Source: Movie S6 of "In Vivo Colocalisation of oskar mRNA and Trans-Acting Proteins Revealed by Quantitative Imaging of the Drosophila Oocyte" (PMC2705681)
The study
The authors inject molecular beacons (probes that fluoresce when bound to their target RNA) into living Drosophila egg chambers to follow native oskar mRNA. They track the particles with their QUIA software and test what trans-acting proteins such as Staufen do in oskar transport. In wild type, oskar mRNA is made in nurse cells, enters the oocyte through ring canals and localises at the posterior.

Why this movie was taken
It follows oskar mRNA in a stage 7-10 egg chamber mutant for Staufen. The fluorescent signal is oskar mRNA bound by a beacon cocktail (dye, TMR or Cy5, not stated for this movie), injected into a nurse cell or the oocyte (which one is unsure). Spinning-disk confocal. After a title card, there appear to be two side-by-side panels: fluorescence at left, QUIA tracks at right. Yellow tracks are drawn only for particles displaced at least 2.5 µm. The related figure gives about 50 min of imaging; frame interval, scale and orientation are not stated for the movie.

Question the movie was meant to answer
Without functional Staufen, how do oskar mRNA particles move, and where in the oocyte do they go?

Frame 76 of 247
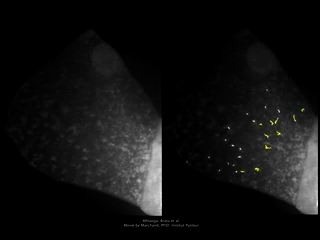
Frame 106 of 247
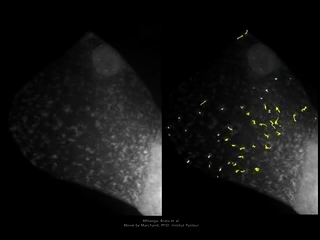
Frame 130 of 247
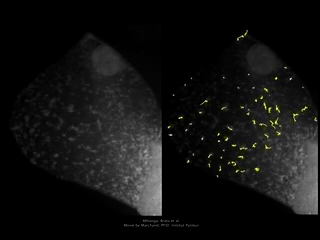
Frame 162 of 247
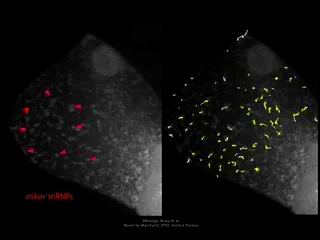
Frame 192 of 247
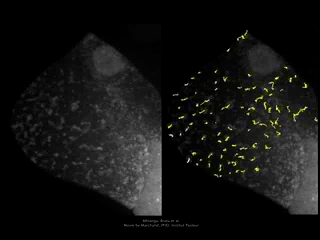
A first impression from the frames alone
The finished track map forms a large ordered field, as cytoplasmic flow or deformation would, rather than independent runs. Seen: by 222-233 tracks in the rounded half and along the cortex on the nuclear side lie along a common oblique axis pointing toward the nuclear side. Tracks near the opposite cortex are shorter and steeper, and those on the anterior side are bent and mixed. Neighbouring tracks agree in direction while distant regions differ. Inference: this smooth spatial change suggests slow flow, shear or tissue deformation, so the 2.5 µm cutoff could be met by passive transport and the QUIA tracks may overstate motor activity. Whether it belongs to the mutant, the stage or the injection is unknown. Cortical microtubules could also align runs.

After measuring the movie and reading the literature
Much of the RNA movement is shared drift
In one fly egg cell lacking Staufen, most long RNA-particle displacements are shared with neighbouring particles, and the cell's nucleus and rear edge move by similar amounts, so the drawn tracks mix bulk motion of the cell with any travel of the RNA itself.

The question for this movie is how oskar RNA particles move without Staufen. The first reader saw an ordered track map and suspected flow or deformation. I measured the track-free left panel. The decisive test, a labelled passive tracer, does not exist here, and the three wild-type movies opened could not be tracked, so this concerns one oocyte.

The order is real. Neighbouring particles predict 57% of one another's squared displacement in the last 48 images, against 22% shuffled, and agreement beyond the global mean fades to zero by 35-50 px. Motion points anteriorward and up, peaks below the nucleus (7.4 px) and falls to 1.3 px near the opposite cortex (64 tracks). The drawn tracks follow this field at 44 sites (p=0.0075), although cruder counts of separate track segments were not significant.

The cell moves too. The nucleus shifts about 4.5 px, the posterior rim retreats and the anterior rims bulge. The cutoff is about 2.9 px (inferred), so the nucleus itself would pass. Of 90 long tracks, 73% exceed the cutoff; 59% do after subtracting the nucleus and 24% after subtracting local motion. The residual is near-diffusive (slope 0.96 against 1.56). Drift alone is not enough, so a slow internal shear or flow is inferred.

The authors say particles reaching the posterior drift back anteriorly, as if not captured. Within 15 px of the posterior rim, 14 late and 13 early particle tracks moved inward by about 2 px, while their distance to the rim changed by 0.1 +/- 0.2 px; 20 of the 27 held within 1 px. Inward motion there is mostly the edge's own. But its anterior component is under 1 um, and deeper particles (n=7-8) move further anteriorly and may leave the rim slightly. So real interior retreat is not excluded, nor is capture shown, nor are the paper's other oocytes (N=23) addressed.

Local subtraction would hide cooperative motor motion, and fast runs between frames are invisible. Whether the shared motion is passive, and whether mutation, stage, mounting or injection causes it, is untested.

The paper plots the map (Fig 3A, mirrored) and names flow as a driver. It corrects nuclear motion for Hrp48, but I found no correction here; Data S1 could not be opened. Advection of slow particles is known from Zimyanin 2008, and flow plus active diffusion of vesicles from PMC5688094. What remains new is a caution about one published track map.

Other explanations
1. Pure stage drift or rigid displacement: FOR nucleus and posterior rim move alike; AGAINST near-still opposite cortex, outward ventral-anterior rim, interior faster than nucleus. About 10% alone; likely a component.
2. Motor runs aligned by a microtubule array: FOR smoothly varying axis; AGAINST same-sign motion (85-94% anteriorward in posterior and mid-dorsal cell), smooth speed profile, diffusive residual, slow net rate (about 5-10 nm/s, inferred). Second-scale runs would be missed. About 15%.
3. Focus change or projection: deformation could alter the section; the same bodies and nucleus persist. About 5%.
4. Brightness change or bleaching: nucleus correlates 0.96-0.99 while shifting. <3%.

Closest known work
Nearest: PMC2585615 (Zimyanin 2008, opened passages): GFP-Staufen granules never exceeded flow speed and moved with surrounding organelles; slow particles are carried by flow. Same principle; differs in genotype passages read and has no cell displacement or rim-frame measurement in what I read. PMC5688094 (opened passages): stage-9 vesicles show flow (36 +/- 15 nm/s) plus active diffusion; same decomposition, not oskar; notes deformation and drift in ATP-depleted oocytes. PMC10202831 (opened passages): stau RNAi changes oskar RNP runs in extracts and cites paucity of oskar transport in live stau mutants. PMC2705681 (source, opened): plots these tracks and invokes flow. PMC4580948, PMC8046350, PMC7112953: abstracts only. Left as new: in this one movie, how much displacement is shared with neighbours, nucleus and rim.

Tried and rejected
Rigid and affine fits to rim plus nucleus (worse than translation; rim unstable with threshold). Segmenting QUIA tracks (50 and 25 segments, not significant), replaced by structure tensor. Wild-type S2 and S4 (untrackable). Oocyte area: threshold-dependent and non-monotonic, no shrinkage claimed. My first wording, that posterior particles' anteriorward drift is the rim's retreat, was narrowed: rim particles move <1 um anteriorly, and deeper particles (n=7-8) are undecided.

